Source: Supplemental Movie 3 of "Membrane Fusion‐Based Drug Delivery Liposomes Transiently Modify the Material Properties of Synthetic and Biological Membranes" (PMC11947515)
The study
The authors add positively charged liposomes to giant model vesicles and to living cells, and test how they interact with the membranes, whether their contents reach the inside, and whether the membranes are affected.

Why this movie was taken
It follows living human embryonic kidney (HEK) cells in real time during exposure to liposomes carrying a water-soluble cargo. Cyan is Atto647-DOPE, a lipid dye in the liposome membrane. Green is FITC-labelled 3 kDa dextran, the cargo loaded inside the liposomes. Red is sulforhodamine B (SRB, 10 µM in this type of experiment), added to the outside medium; it does not cross intact membranes, so it serves as a marker of cell leakage. The liposomes are probably DOTAP:DOPE (1:1) at 300 µM lipid, as in the related figure, but this is not stated for the movie itself. Single merged confocal view, cells at 37 °C in isotonic sucrose. Printed clock 0.0 to 11.0 min, 23 frames, about 0.5 min apart. No scale bar visible in the frames supplied.

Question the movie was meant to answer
How are the liposome lipid, the cargo and the outside dye distributed relative to the cells, and does this change over time?

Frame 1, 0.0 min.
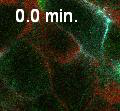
HEK cells sit in close contact here, each enclosed by a plasma membrane that normally excludes polar solutes such as SRB and dextran. Cationic liposomes should be drawn to the negative charges of the cell surface, such as sialic acids and heparan sulphate, and low-salt sucrose screens that attraction little. What follows binding is the question. Fusion, which DOPE is known to favour, would put Atto647-DOPE into the plasma membrane and release FITC-dextran into the cytosol; endocytosis would give separate spots carrying both; damaged membranes would let SRB in.

At clock zero the membranes still appear to be barriers: SRB fills the clefts between cells, including a crescent beside the central cell, while most cell interiors stay dark to it. Liposome lipid has already reached some cells, so zero is probably not the instant of first contact. Atto647-DOPE lines the edge of the upper right cell most strongly, along its outer side and corner, and is weak on most neighbours, which suggests uneven access or binding. A continuous line fits either docked liposomes or merged lipid. That cell also has a faint, diffuse FITC and lipid-dye haze inside; this could be early delivery, but autofluorescence or out-of-focus membrane could contribute. Brighter dextran patches at two cell margins are probably liposome clusters.

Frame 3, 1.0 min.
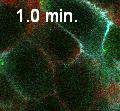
Liposome lipid is spreading over more of the cell surface, while a faint dextran haze strengthens in one cell. On the upper right cell, Atto647-DOPE has strengthened and now also traces a thin, continuous line along its contact with the central cell; either membrane could carry it. Lipids in plasma membranes typically diffuse about a micrometre squared per second, so lateral spread after fusion could contribute within a minute; fresh docking along the cleft would look similar. The left cell's margin is also gaining lipid, with a dextran-rich spot at its outer edge, probably a liposome cluster.

In the right-hand neighbour, FITC-dextran rises as a weak, diffuse haze. Lipid dye rises there too, by somewhat less, and SRB hardly changes. A little cargo released into the cytosol would fit, but so would whole liposomes bound above or below the plane, which carry both labels; leakage from outside fits least.

The SRB crescent and the upper left cleft narrow while adjacent interiors stay dark, so cells are probably closing the gaps by swelling or shifting, though focal drift could contribute.

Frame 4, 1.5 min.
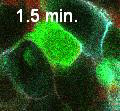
The central cell has taken up liposome cargo within half a minute. FITC-dextran, almost absent inside it at 1.0 min, now fills it nearly evenly to its margins, with no dark nucleus. Small dextrans of 3 kDa typically cross a cell in seconds and pass nuclear pores, so this fits a burst of release into the cytosol. Endocytosis would be slower and give spots. SRB does not clearly rise inside, although it is smaller than the dextran, which argues against open pores and favours liposome fusion; the strong FITC signal could hide a little SRB. Atto647-DOPE gains only modestly at this margin, so the site of fusion is unclear and may be out of plane.

Most adjacent cells stay dark, so delivery differs sharply between cells. Two other dextran signals appear in the same half minute. A rounded body with some lipid dye at the right is either a newly loaded cell or a liposome aggregate. A patch with little lipid dye inside the lower left cell's outline could be a vacuole, or a process of the loaded cell lying over it.

The right-hand neighbour keeps its faint haze without a comparable jump, so it has at most received far less cargo.

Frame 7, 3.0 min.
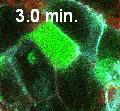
The central cell keeps its delivered cargo while its cross-section narrows and more liposome lipid collects at its surface. FITC-dextran brightens by about a tenth in the first half minute, then levels off and stays evenly spread, so most release was probably quick, though display saturation could hide further gains. The cell's width shrinks by about a sixth with much less change in length. Loss of volume would concentrate the cargo and could explain some of the brightening; a plane cutting a narrower part of the cell would look the same. Retention without visible SRB entry argues against lasting large pores. Adjacent cells stay mostly dark; any gap junctions would not pass this dextran, as their usual limit is near 1 kDa.

Atto647-DOPE thickens at the central cell's end facing the upper right cell. That cell's outer corner also gains lipid, with a broader haze just inside and little rise in dextran, so lipid loading and cargo delivery do not go together. Docked liposomes, hemifusion (lipid mixing without content release) or tilted membrane could explain this.

In the lower left cell, the dextran patch tightens into a ring-like spot with little lipid dye, still either a vacuole or out-of-plane material. The rounded body at the right turns patchy with lipid, leaving loaded cell versus aggregate unresolved.

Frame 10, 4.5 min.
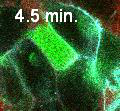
The central cell still holds its cargo and goes on narrowing, but FITC-dextran stops accumulating and slips by at most a tenth after 3.5 min. The SRB signal inside it rises slightly, evenly and in step with a faint lipid-dye haze, to a level still well below the medium. Because both rise together, membrane and dye-filled cleft overlapping the focal plane explain it better than entry through open pores, though a trace of SRB cannot be excluded. Slow bleaching or a small focus shift could account for the dextran loss and for the fading dextran spot in the lower left cell. Atto647-DOPE now outlines more of the central cell's lower end, so lipid is still arriving or spreading there after the burst of release.

In the upper right cell, a dextran haze grows inward from the lipid-rich outer corner, while the rest of the cell stays dark. Freely released 3 kDa dextran should even out within seconds, so this cell has not repeated the central cell's burst. Cargo held in docked or internalised liposomes, or a sloping membrane, fits better.

The rounded body at the right has narrowed into a dextran- and lipid-bearing wedge along the cell junction, with lipid-rich patches beside it. This favours liposome material between cells, though a thin cell edge remains possible.

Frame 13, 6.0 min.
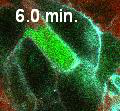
The central cell still holds its delivered cargo while medium begins to open up around the cell group. SRB-filled spaces widen beyond the lower left cells and outside the upper right cell, nearly doubling their share of the field since 4.5 min. Retraction or rounding could do this, as could a focal plane moving to where cells are narrower. Untreated HEK cells in the study's SRB-only movie also let medium in between them, so liposomes need not be the cause. Inside the loaded cell the slight SRB signal falls back, so the plasma membrane still appears to be a barrier some four and a half minutes after the burst. Atto647-DOPE now traces both long sides and the thick lower end.

The central cell keeps narrowing, by about another sixth. Its FITC-dextran stays even but dips at 6.0 min, just as the lower left cell's spot almost vanishes and the thin dextran-filled strand along that cell's upper margin, present since loading, becomes more distinct. Such simultaneous changes favour a focus shift over new delivery or escape.

The wedge at the junction broadens, then loses dextran signal more than lipid dye, which could mean cargo escape, bleaching or a different plane. In the upper right cell, the haze becomes more lipid-rich without filling the interior. A lipid patch at the right now resolves into a ring, perhaps a coated cell protrusion or large vesicle.

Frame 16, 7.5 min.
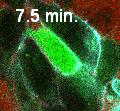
The central cell still keeps its cargo, now about six minutes after it was delivered. FITC-dextran brightens again between 6.0 and 6.5 min and then holds, evenly spread, while the strand over the lower left cell thins. Bleaching cannot reverse, so part of the earlier dip was probably a focus change rather than bleaching or escape; a small second release remains possible. SRB-filled medium keeps widening beyond the lower left cells and outside the upper right cell, yet SRB does not rise inside the loaded cell, so any opening that admitted dextran has probably resealed or never linked cytosol to medium.

Atto647-DOPE at the central cell's lower end changes from a sharp rim to a broader cap as that end shifts outward, consistent with sloping membrane or packed docked liposomes.

From the wedge, a graded haze of dextran with some lipid dye reaches further into the cell below. It builds over minutes and from one side, unlike the central cell's burst, so overlying liposome material or sloping membrane fits better than free cytosolic dextran.

In the upper right cell, the haze stays beside the lipid-rich corner and the interior remains dark, strengthening the case for confined cargo. Lipid binding alone still does not predict delivery.

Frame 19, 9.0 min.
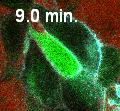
The central cell continues to hold its cargo without visible SRB entry, while the cells around it shift or pull back. FITC-dextran stays bright and even, dimming only slightly, and SRB still ends sharply at the cell's upper end, where the dye-filled cleft lengthens as that end tapers. Atto647-DOPE at the lower end changes from a broad cap back to a clearer rim, favouring a sloping membrane over a lasting pile of docked liposomes.

The lower left cell's outer margin moves inward, and SRB-filled medium occupies more of the space beside it. Cell retraction or rounding could do this, but a focus change is also likely because several outlines shift together. By 9.0 min a soft dextran patch appears near that margin with little lipid dye; its confinement argues against a cell-wide burst of release and fits trapped cargo or material entering the focal plane.

The upper right cell's haze stays lipid-rich and local, so it still shows no clear cell-wide delivery.

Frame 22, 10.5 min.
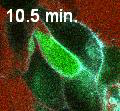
The central cell retains its delivered cargo about nine minutes after the burst, while the gaps around it continue to open. FITC-dextran dims somewhat by 10.5 min, more in the broader lower part, but still stops at the cell edge. SRB strengthens in the medium beside the left-hand cells and appears as a thin streak between the central and lower left cells, without clearly filling either. Medium is therefore probably reaching new clefts as cells retract or shift, so the dimming fits a focus change, slight dilution by swelling or bleaching better than leakage.

Atto647-DOPE sharpens into a continuous line along the contact with the upper right cell, extending past the central cell's lower end. Several outlines shift together, so this is probably membrane now standing upright in the focal plane rather than new lipid delivery.

The upper right cell's haze condenses into a rounded, lipid-bearing patch, which favours an internal compartment or membrane fold over free cytosolic dextran. The lower left dextran patch fades without spreading.

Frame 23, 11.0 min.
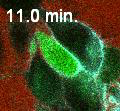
The central cell ends the movie still loaded, about nine and a half minutes after the burst, with FITC-dextran spread evenly and no clear SRB inside. Its upper end turns blunter, and the dextran-filled lobe beside it still joins it there while SRB lies in the cleft below. The lobe is therefore probably a process of the same cell, sharing its cytosol. SRB also reaches further around the shifting left-hand cells, whose interiors remain darker than the medium.

In the upper right cell, the lipid-rich haze broadens again into a crescent facing a sharply bounded dark interior, so my reading of a condensed compartment was too firm; sloping membrane or labelled internal membranes fit as well. The haze in the cell below is no longer growing and stays densest next to the junction, so that cell has not filled with free dextran. The right-hand neighbour's faint haze has sunk back to about its level at the start, leaving no lasting delivery there.

Across the movie, lipid binding is widespread, but only one cell shows clear, lasting cytosolic delivery, without detectable leakage; fusion remains the likeliest route, though not directly seen.

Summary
Cationic liposomes bind the negatively charged HEK cell surface. If their membranes then fuse with the plasma membrane, their lipid joins it and their cargo enters the cytosol. At clock 0.0 liposome lipid already marks the upper right cell, and SRB lies mainly between cells. Between 1.0 and 1.5 min FITC-dextran fills the central cell evenly, then stays until 11.0 min with fluctuations that focus could explain. Its level far exceeds that of the medium, so simple inflow of released dextran through pores is unlikely; fusion of loaded liposomes is probable, though rapid escape from endosomes is not excluded. The loaded cell's cross-section narrows by about 40% between 1.5 and 6.0 min with little change in length. The upper right cell binds much lipid yet shows only a local, lipid-rich haze, which could be docked or internalised liposomes, or sloping membrane. SRB-filled spaces widen from about 4.5 min, from under a tenth of the field to over a third, but interiors stay darker than the medium.

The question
The movie answers this partly. Liposome lipid lies mainly at cell boundaries and covers more of them by 6.0 min. Dextran goes from nearly absent to uniform inside the central cell between 1.0 and 1.5 min and remains at 11.0. SRB stays outside: its signal in the loaded cell rises slightly up to 4.5 min, in step with lipid dye, and falls back. There is thus no detectable lasting leakage, although bright dextran could hide a little SRB. Untreated cells in the SRB-only movie likewise exclude SRB for over 30 min, whereas leaky cells are plain in the movie with 500 µM DOTAP:DOPE. Only one cell shows clear delivery. A single merged plane with shifting outlines cannot show how the cargo entered, or separate merged lipid from docked liposomes.

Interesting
1. Lipid and cargo follow different courses at the central cell. Along its contact with the upper right cell, most of the lipid gain comes before loading; along its other side and lower end, most comes after. A large liposome may have fused out of plane, since small ones carry much membrane per unit of cargo. I am moderately sure of the order, not the cause. Uptake of DOTAP:DOPE liposomes has been described as mostly endocytic, switching to fusion with about 5 mol% of a chromophore-bearing lipid (PMC5855568), so the route deserves testing. Fast z-stacks, sized liposomes and photobleaching of the lipid line would help.

2. Lipid-rich cells need not receive cargo. The upper right cell may hold docked or hemifused liposomes, or differ in surface sugars, membrane tension or cell-cycle stage. The mismatch is clear, but rests on few cells. Lipid-quenching and content-mixing assays, heparinase treatment and many-cell counts would help.

3. The SRB crescent beside the central cell closes around loading, then that cell narrows and gaps open around the group. Swelling followed by volume loss is possible; so are retraction and a drifting focal plane. Gaps also widen in the untreated SRB-only movie, so the opening is not specific to liposomes; sucrose without added calcium would weaken cadherins. Volume imaging with calcium-supplemented controls would separate these.

